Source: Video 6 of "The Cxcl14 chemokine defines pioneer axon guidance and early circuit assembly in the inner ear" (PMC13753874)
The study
The authors film sensory neurons in living, anaesthetised zebrafish embryos to see how the first (pioneer) axons of the statoacoustic ganglion (SAG), which serves the inner ear, grow and find hair cells, and they test a candidate guidance molecule. The posterior lateral line (pLL) ganglion develops nearby and sends central axons to the hindbrain.

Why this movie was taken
It belongs to the basic description of axon growth beside the otic vesicle; no treatment is stated. According to the matching figure, the embryo carries TgBAC(neurod1:eGFP)nl1, which labels sensory neurons and their axons (shown in white on black). Single-panel confocal time-lapse, from about 26 to 33.5 hours post-fertilisation at the start and end, one frame every 15 min 45 s; the printed clock (h:min:s) runs from 00:00:00 to 08:08:17. Time series were drift-corrected, so black borders may appear. Scale bar 10 µm in the caption (the matching figure gives 20 µm). No structures are labelled in the frames.

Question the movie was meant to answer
How do SAG axons and pLL axons behave relative to each other over this period, and do any contacts between them change?

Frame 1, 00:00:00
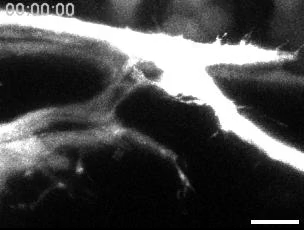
Two sets of placode-derived sensory neurons share this territory, both labelled by neurod1:eGFP. SAG neurons are bipolar: one process reaches toward hair cells in the otic vesicle, the other carries input to the hindbrain. pLL neurons, whose ganglion lies behind the ear, also send central axons to the hindbrain. Growth cones steer by extending and withdrawing filopodia that sample guidance cues and neighbouring axons, so contact between the two populations could lead to bundling, crossing or retraction. The movie tests which occurs.

At a reported 26 hpf (a wider film of this same embryo is dated about five hours later), the saturated Y-shaped bundle is probably the pLL central projection. In the study's earlier-stage films, pLL axons join a thinner labelled hindbrain tract that runs on past their entry, which fits the dim bands alongside the bundle here. Its tapered posterior limb, fringed with filopodia, may still be extending. The dimmer fibres and cells are the SAG: in the wider film they run back from the main ganglion, as pioneer axons. Their central fibres rise to meet the bright bundle near its hindbrain entry, though a projection cannot prove membrane contact there. Another SAG process extends posteriorly, ending in a slender, forked growth cone, while finer processes explore beneath the ganglion. Unlabelled tissue still separates this posterior process from the pLL trunk, whose near flank bears short filopodia, so it shows no visible contact yet.

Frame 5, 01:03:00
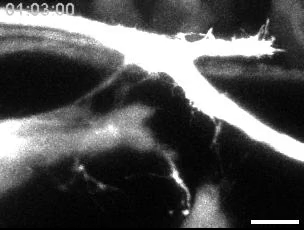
The posterior SAG axon advances slowly and meets a newly arrived labelled cell, while the pLL trunk makes its first sizeable protrusion into the gap. The SAG axon lengthens by roughly half a scale bar in an hour, and its forked growth cone becomes a curved shaft ending in bright beads, with a thin side process reaching anteriorly. The newcomer, perhaps a migrating neuron, enters beside this tip by 00:47, and at 01:03 the terminal bead lies against it in projection. The beaded tip could therefore mean a pause at the encounter or the start of cone collapse. The trunk's flank filopodia turn over between frames, but by 01:03 one is a longer process pointing into the gap, from which a very faint thread continues toward the newcomer; it is probably a filopodium or nascent branch. No join between the trunk and the SAG axon is visible.

SAG cell bodies, or new neurons joining them, extend posteriorly along the axon's base, as expected if neuroblasts crawl along pioneer axons to build the posterior lobe. The SAG central fibres resolve from a broad band into thin strands that still reach the pLL bundle, so that apparent contact persists. The longitudinal tract's posterior end made no net advance despite vigorous filopodia, so the first note's suggestion of extension is not supported here.

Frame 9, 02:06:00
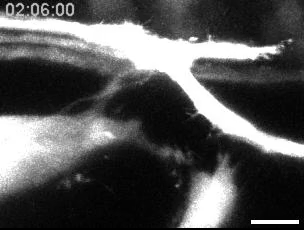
The posterior SAG axon has switched from advance to withdrawal just after meeting the labelled cell, which is now the more active explorer. The axon first gathers into a bright bead trailing a thin thread along that cell, then shortens and dims into scattered puncta. This favours collapse over a pause, and its timing would fit contact-induced retraction, although part of it may have left the imaged depth. The fine processes beneath the ganglion also dwindle to puncta.

The neighbouring cell pushes toward the pLL trunk and spreads two arms by 01:34. By 01:50 a broad, dim arm overlaps the SAG axon's remnant, then withdraws, and by 02:06 the cell has a forked tip aimed at the trunk. It may be a migrating SAG neuroblast or a neuron of a nearby cranial ganglion, such as the glossopharyngeal. The trunk's long protrusion is gone within one frame; at 01:34 another reaches this cell or stops just short of it, then withdraws. Such turnover suggests filopodial sampling from both sides rather than a nascent branch, with no lasting join visible. SAG central strands draw together and still meet the pLL bundle.

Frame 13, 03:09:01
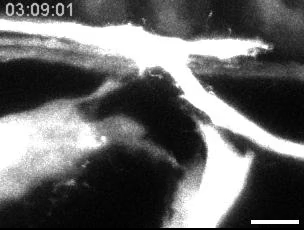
The labelled cell group beside the posterior SAG axon has made the interval's first durable apparent contact with the pLL trunk. By 02:21 one slender process touches the trunk, and by 02:37 a second contact forms farther posteriorly. Only the anterior one is kept: by 03:09 it has thickened into a broad shaft that still tapers to a narrow contact, while the posterior arm stops short of the trunk. This looks like exploratory contacts being sorted, with adhesion probably stabilising one. A dim strand runs from the contact along the trunk toward the hindbrain, which may be a new axon starting to follow pLL fibres or a pLL-derived process. Brighter and dimmer parts now suggest several cells rather than one; whether they are SAG or another ganglion remains unsettled.

The posterior SAG axon's withdrawal was temporary. It regrows a branched tip by 02:21, keeps remodelling, and by 03:09 its slender end reaches the group's dim flank again, so a second encounter follows the first without immediate collapse. SAG central fibres condense into a shorter, thicker strand still reaching the hindbrain entry.

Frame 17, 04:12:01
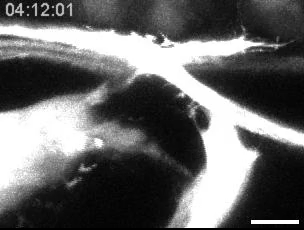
The labelled cell group's link to the pLL trunk consolidates quickly and then holds. The narrow taper becomes a broad junction by 03:24 and stays broad to 04:12. A dimmer recording of the same embryo confirms this width, but the group's end still stands out from the trunk there, so its fibres abut the pLL axons rather than merging invisibly with them. More processes have probably joined the first, with adhesion stabilising them. The group's posterior arm remains a shoulder short of the trunk, and a brief trunk bulge toward it at 03:40 flattens again, so one route is still favoured.

Just hindbrain-ward of the junction, fine filopodia keep turning over. By 03:56 a slender process leaves the group there, and by 04:12 fine strands border a small gap against the trunk, perhaps further fibres joining.

The posterior SAG axon keeps its apparent contact with the group's near flank, so any link to the pLL trunk is indirect. The ganglion's dim posterior tail extends along this axon and closes roughly half the remaining distance, which fits neuroblasts crawling along a pioneer. SAG central strands split and regroup but still reach the hindbrain entry. The longitudinal tract sends a longer thin process posteriorly, but its thick bundle does not advance.

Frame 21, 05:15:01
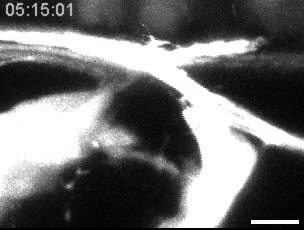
The labelled cell group keeps its junction with the pLL trunk and extends both margins along it. Hindbrain-ward, the small gap fills with dim fibres by 04:27, leaving a short spur and the junction margin farther up the trunk by 05:15, as expected if processes creep along pLL axons by adhesion. In a dimmer recording of this embryo at 04:59, however, the group ends in a rounded knob, and a thin dark seam separates much of it from the trunk. The two therefore run side by side, and saturation here makes the union look more complete than it is. On the posterior side, the trunk bulges into the notch from 04:27 and the group's shoulder rounds toward it, leaving a narrow slit by 05:15 with near or apparent contact at its mouth. The single favoured route may therefore be becoming a wider interface.

The posterior SAG axon keeps its contact with the group and looks thicker and brighter by 05:15, probably because fibres or cell bodies have joined it; it still reaches the trunk only through the group. The bright SAG central strand fades by 04:59, but dim fibres still approach the hindbrain entry and merge with a faint band alongside the bright tract. The tract's long posterior process withdraws, leaving a blunt, frayed tip without net advance.

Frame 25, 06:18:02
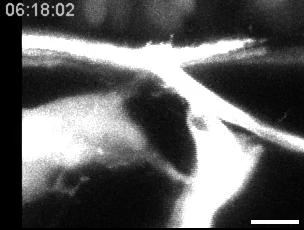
The labelled cell group keeps its broad junction with the pLL trunk but remodels both margins. Hindbrain-ward, the spur separates from the trunk by a notch at 05:46. Dim processes then bridge it, leaving a small enclosed pocket by 06:18, as expected if fibres zip up by adhesion around a last gap. On the posterior side the slit widens and deepens. The group's shoulder only grazes the trunk before ending as a faint point just short of it, so the earlier suggestion of a wider interface there is not supported.

The posterior SAG axon stays attached to the group as a straighter strand, possibly under tension, while the ganglion's posterior margin moves toward the group, probably as cell bodies follow the axon. A focus shift could contribute, since the ganglion also dims. Beneath it, scattered puncta become a fine looped process.

SAG central fibres still reach the hindbrain entry faintly. The longitudinal tract does not clearly advance, but a dimmer strand beneath its posterior limb becomes distinct, perhaps a later fibre following the pioneers.

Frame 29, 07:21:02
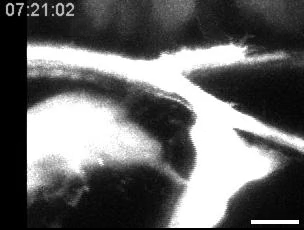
The labelled group widens its junction with the pLL trunk again. The enclosed pocket fills by 06:33, as expected if fibres close ranks by adhesion, though saturation could hide a remaining gap. On the posterior side, the shoulder sends a tapered process that appears to touch the trunk farther posteriorly at 06:49, at the limit of the field. It then shortens into a broad lobe with a faint tip near the trunk, so that second contact is again not clearly kept, even as the junction advances into the slit.

Fine parallel strands now curve from the junction along the pLL trunk into the dim band beside the hindbrain tract, probably axons using pLL fibres as a scaffold.

The SAG rounds up and moves closer to the group, shortening the still-attached posterior axon, as expected if neuroblasts following the pioneer axon are filling the posterior lobe; in other work, removing pioneer neurons prevents this lobe from forming (PMC10651105). The ganglion's brightness returns, so the earlier dimming was probably largely focal. Beneath it, the looped process grows into a small network, probably peripheral branches exploring toward the otic vesicle. The direct central link is very faint by 07:21. The dimmer strand under the tract's posterior limb advances by about half a scale bar, beyond the thick bundle's stalled, frayed tip.

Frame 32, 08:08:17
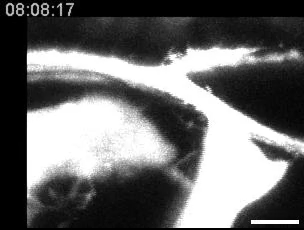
The labelled group ends the movie broadly joined to the pLL trunk and still adding contacts. Its posterior shoulder reaches the trunk again with a faint process at 07:36, enclosing a wedge of unlabelled tissue. The bright lobe then advances behind this process, nearly closing the wedge by 08:08. That sequence suggests pathfinding processes followed by thicker fibres or cell bodies, and the second contact now looks more durable than before, although its final join is faint. Hindbrain-ward, a small slit reopens within the junction at 07:36 and closes by 08:08, which supports fibres still packing together by adhesion; the fine strands along the trunk's flank no longer stand out separately.

The SAG adds a second fine process to the group's near flank by 07:52 and keeps it, so its posterior link is being reinforced. Its peripheral network beneath the ganglion enlarges into adjoining loops. No separate central strand can be resolved, although the swelling ganglion now nearly fills that gap and its glow could hide one. The band beside the hindbrain tract separates into a strand again, but it is no brighter than in the first hours, so later axons need not have joined it; in zebrafish, SAG and lateral-line axons are known to project side by side in the hindbrain (PMC10151581). The strand beneath the tract's posterior limb brightens with little further advance.

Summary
SAG neurons link hair cells to the hindbrain, while pLL neurons send their own central axons there. At 00:00 a bright Y-shaped bundle, probably pLL, already reaches the hindbrain, and dim SAG pioneer fibres meet it near its entry. A posterior SAG axon grows until about 01:03, when its tip lies against a newly arrived labelled cell; it then collapses to puncta by 02:06 and regrows. This cell proves to be part of a group of uncertain identity. It and the pLL trunk exchange brief exploratory processes, and the group touches the trunk lastingly from 02:21. One contact thickens by 03:09 and becomes a broad junction by 04:12, probably through adhesion between fibres lying side by side. The posterior SAG axon reaches the group again by 03:09 and stays attached, with a second fine process by 07:52. A small pocket in the junction closes after 06:18, while the group's posterior contact forms, withdraws and partly returns by 08:08. The direct SAG central link splits into thin strands by 01:03, regroups, fades by 04:59, and cannot be resolved at 08:08. Meanwhile SAG cells fill in along the posterior axon, probably as neuroblasts building the posterior lobe, and fine looped processes spread beneath the ganglion.

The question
Partly answered. Contacts clearly change. SAG central fibres apparently touch the pLL bundle near its hindbrain entry at 00:00, thin into strands by 01:03, are short at 04:12, are faint at 06:18 and cannot be resolved at 08:08. This favours early association followed by loss of the direct link, although the enlarging ganglion and its glow crowd the same gap and could hide remaining fibres. Dim and bright bands run in parallel along the hindbrain throughout. Over the same period, the unidentified group gains a lasting junction with the pLL trunk (absent at 02:06, broad from 03:24), and the posterior SAG axon joins that group, so its own link to the pLL is only indirect. One label for all neurons, saturation and possible focus shifts mean that fibre identity, membrane contact and true retraction remain unproven.

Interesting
1. The late-arriving group may use pLL axons as a scaffold: fine strands run from its junction toward the hindbrain at 07:21, though they are not distinct at the end. A dimmer recording of this embryo shows a seam at 04:59, so the group runs alongside the trunk rather than fusing with it. Fairly confident about the joining, less about the scaffold role or the group's identity. Photoconvert single cells to trace their axons, and ablate the pLL ganglion before 02:00 to see whether the group still finds the hindbrain.

2. A dim strand beneath the tract's posterior limb extends beyond the stalled bright bundle by 07:21. It could be later axons following pioneers yet passing where they paused, or an existing fibre brightening. Moderate confidence. Sparse labelling with unsaturated imaging would distinguish growth from brightening.

3. The posterior SAG axon collapses just after its first encounter with the group, yet keeps the second contact, along which SAG cells then advance. The first collapse could be contact repulsion or coincidence, and the attachment may guide or pull cells; pioneer neurons are known to be needed for the posterior lobe (PMC10651105). Low confidence. Ablating the group before 00:47 would test whether the axon still collapses, and laser-cutting the axon after 04:12 would test tension and whether cells keep advancing.

